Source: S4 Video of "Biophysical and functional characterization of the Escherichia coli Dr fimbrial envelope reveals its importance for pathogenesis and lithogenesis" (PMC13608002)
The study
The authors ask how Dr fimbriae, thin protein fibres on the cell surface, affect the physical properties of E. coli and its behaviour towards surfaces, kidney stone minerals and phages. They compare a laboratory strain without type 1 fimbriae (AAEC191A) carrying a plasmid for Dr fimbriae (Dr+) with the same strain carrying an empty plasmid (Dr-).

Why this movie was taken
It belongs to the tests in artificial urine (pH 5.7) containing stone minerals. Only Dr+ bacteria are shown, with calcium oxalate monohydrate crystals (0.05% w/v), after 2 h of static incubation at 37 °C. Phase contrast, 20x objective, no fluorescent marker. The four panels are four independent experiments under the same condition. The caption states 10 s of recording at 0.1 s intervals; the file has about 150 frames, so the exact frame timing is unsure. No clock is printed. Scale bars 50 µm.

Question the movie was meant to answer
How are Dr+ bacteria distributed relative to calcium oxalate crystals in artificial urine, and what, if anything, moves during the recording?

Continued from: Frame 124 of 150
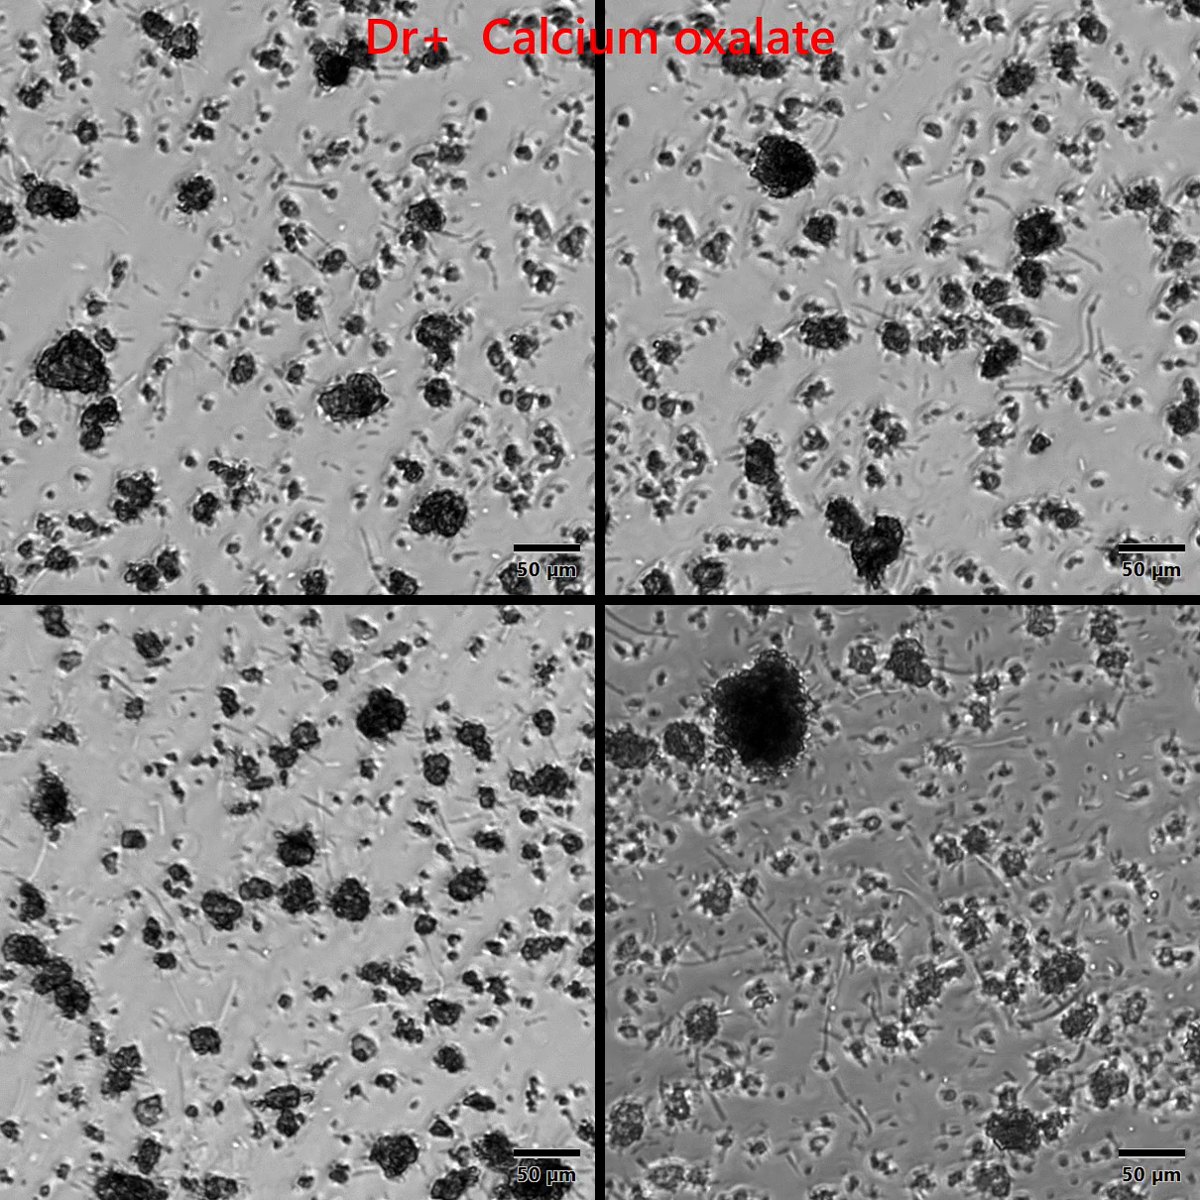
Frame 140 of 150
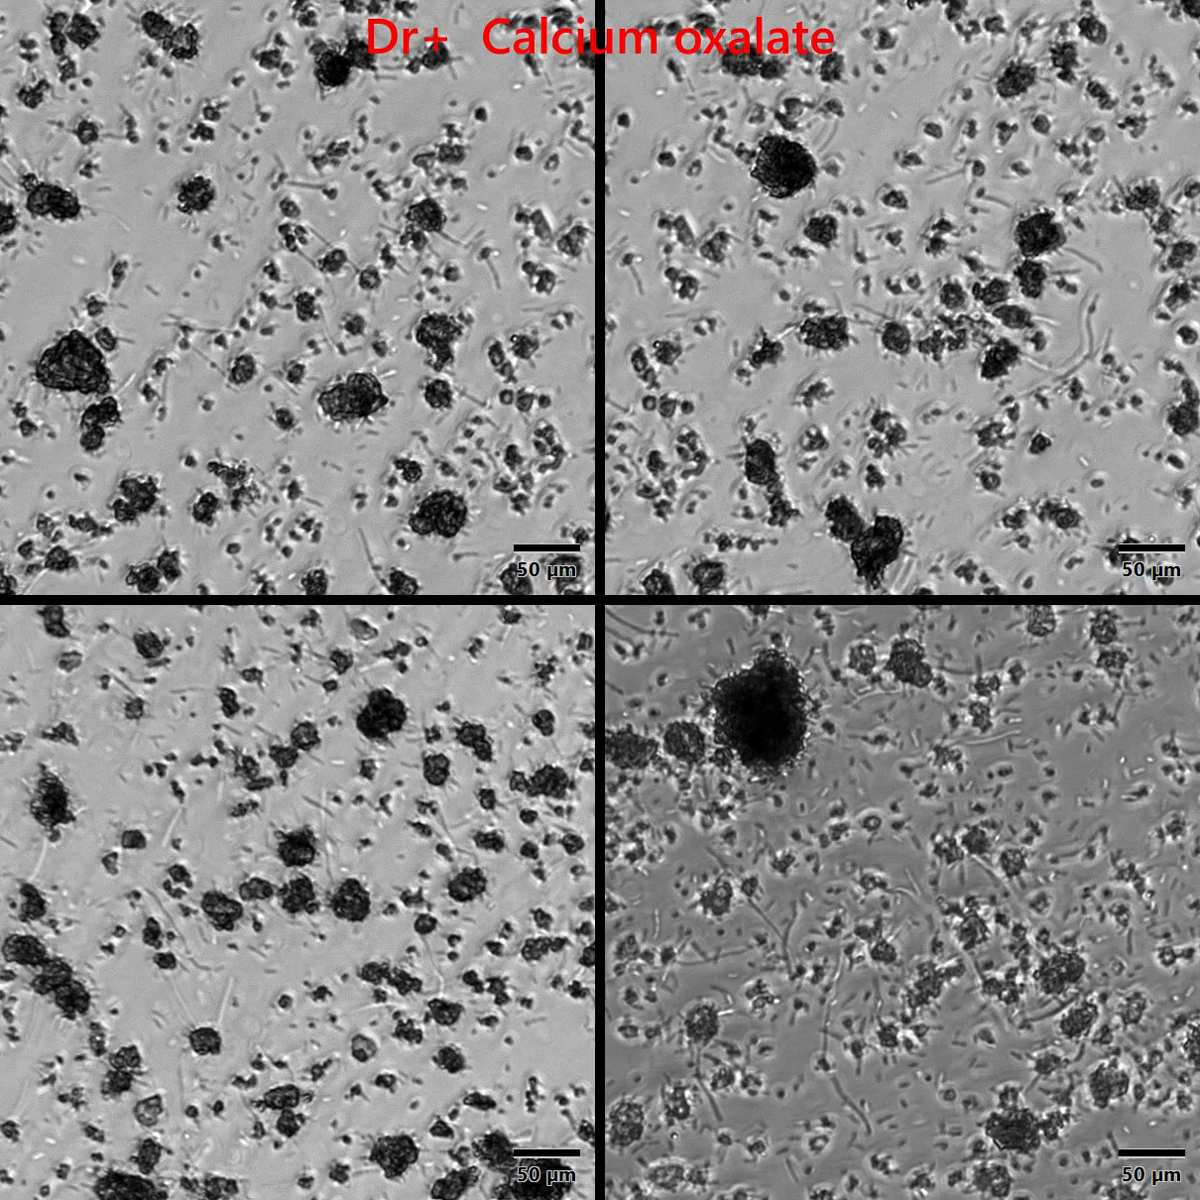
Two kinds of movement stand out in this 1.1 s: a displaced crystal comes to rest, and a swimmer reaches mineral. In the second field the small crystal that had been swinging settles flush against its neighbour and stops; since the middle of the recording it has moved by roughly one rod length. Such contact is how loose grains could gather into a larger clump, although whether these two bond cannot be seen. The crystal shared by the first two fields makes its largest tilt, over 2 µm, and partly returns, so rocking need not end in displacement.

In the fourth field a small cell runs straight across an open gap at about 60 µm per second by the bar and stops at the edge of a small crystal, where it stays as the interval ends. A cell can thus reach mineral by swimming, in addition to sinking and diffusion.

The rest of the population is steady: fringing rods keep their sites, and most free rods lie singly without large cell-only clumps.

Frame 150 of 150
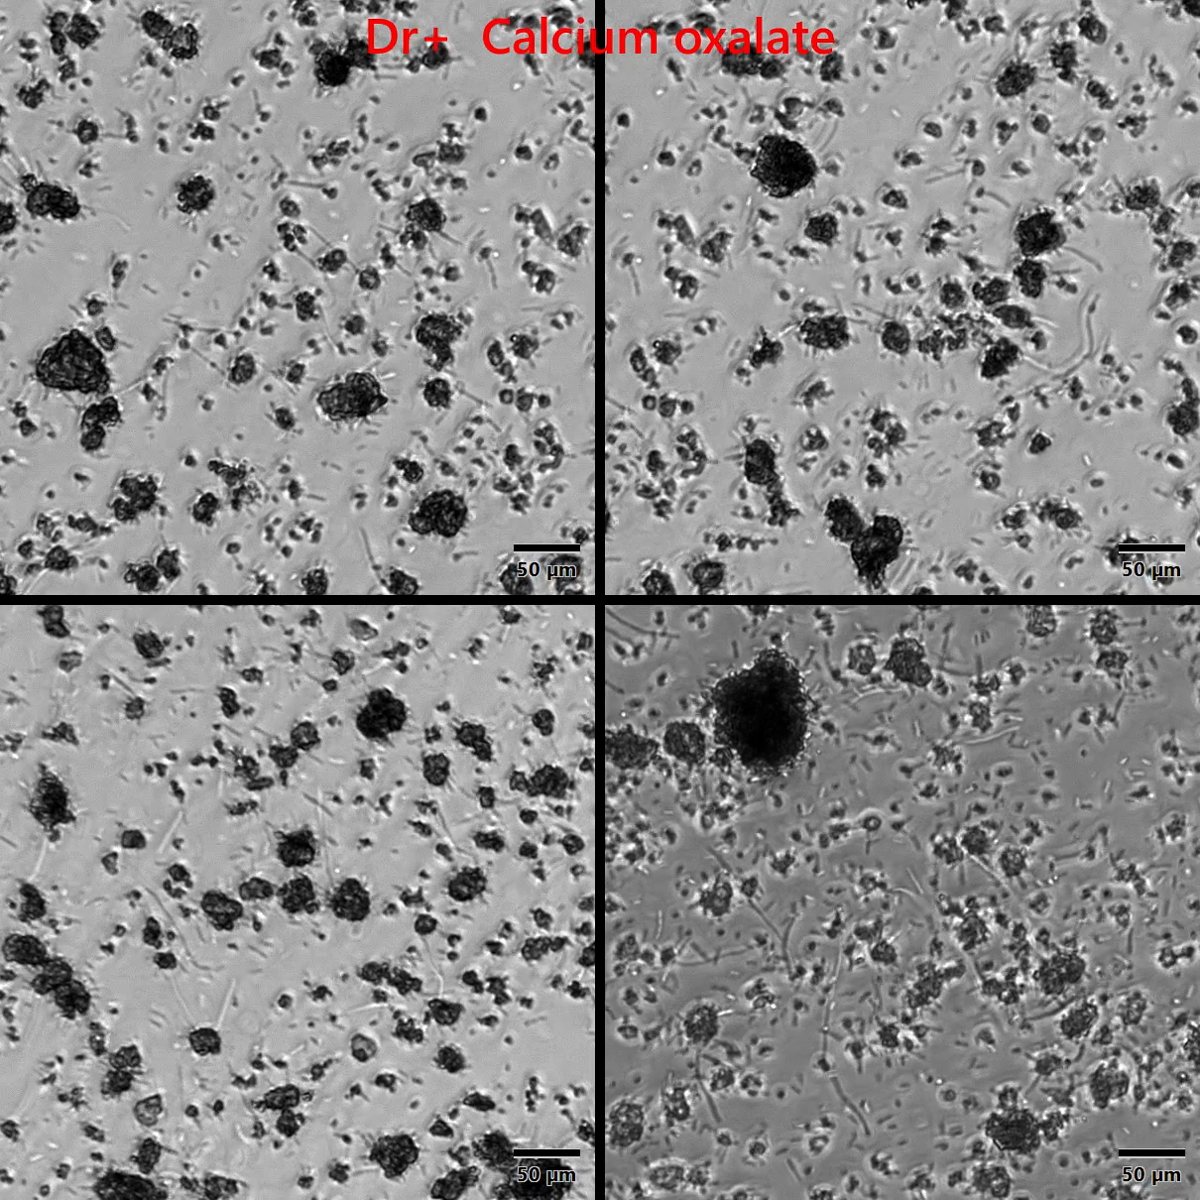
The swimmer in the fourth field leaves the crystal after about half a second at its edge and swims away across the gap, so this arrival did not become a lasting attachment. The fringe in all four fields is otherwise as it was: most rods hold their sites, some wobble in place, and most free rods only jitter. The displaced crystal in the second field stays against its neighbour, and a crystal in the third field still rocks by about 1 µm.

The frames show three states of Dr+ cells: a settled fringe that holds and pivots, a few swimmers that visit crystals and go, and many idle rods between. A small minority of crystals rock or shift, probably driven by attached cells or threads.

In the paper's companion control movie, crystals with Dr- cells are largely bare of radial rods and show no comparable rocking, and Dr+ cells on hydroxyapatite rock no crystals either. That points to the fimbriae and to this mineral, but it does not show the bonds themselves.

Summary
*E. coli* carrying the Dr fimbriae plasmid share acidic artificial urine with settled calcium oxalate monohydrate. After 2 h, before recording starts, rods already fringe many crystals in all four fields, while many others lie singly between them. Over the 10 s recorded (frames 1 to 150, about 0.07 s each), most fringing rods keep their sites. Some pivot on a fixed base, and a long thread rooted on one crystal sweeps by about 35 degrees, as cells held at one end would. A small minority of crystals rock by 1 to 3 µm, and one small crystal swings around its neighbour and comes to rest against it (frames 69 to 132). Most free rods only jitter, but a few swim: one crosses the third field (29 to 46), one in the second field leaves a clump, visits two crystals and leaves again (54 to 127), and one in the fourth field reaches a crystal and departs (130 to 150). A shared displacement of the third field at frame 37 lasts one recorded image and reverses, so it is a stage or camera jolt.

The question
Dr+ cells occur both on crystal edges, often standing outward, and between crystals. What moves is a mixture: anchored rods and threads pivot, a few cells swim, many jitter, and a few crystals rock or shift. Pivoting about a fixed base supports true attachment. The companion control movie helps assign it: with Dr- cells the same mineral is largely bare of radial rods, and none of its tracked crystals rocks as here (about 16 of 229 tracked crystals in this movie, counting the shared area twice, against none of 74 in the controls). Cells lying flat on or under dense mineral are hidden, so the bound fraction cannot be counted. The first two fields overlap by about a fifth, so the panels are not four independent experiments. Rods measure about 9 µm by the printed bar, so absolute distances and speeds may be too large.

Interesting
1. Some crystals move while fringed neighbours do not. Thermal motion should be smaller, so attached cells or threads probably drive it; that it is local is certain, its cause is a guess. The fourth field shows little. Comparing Dr+ cells with and without flagella on the same mineral, at higher magnification, would test it.

2. Swimmers touch crystals for about half a second and leave, while the fringe holds. Fimbriae may vary between cells, or lasting attachment may need longer contact. The visits are clear; the reason is not. Anti-Dr immunofluorescence with tracking of landings and departures would separate these.

3. Threads tens of micrometres long occur among ordinary rods, and one appears to bridge two crystals (frames 1 to 150). Threads also appear with Dr- cells in the control movie, so fimbriae are not required for them. Bridging is tentative. Membrane and DNA stains would separate filaments from chains, and moving one crystal with a micropipette would test linkage.

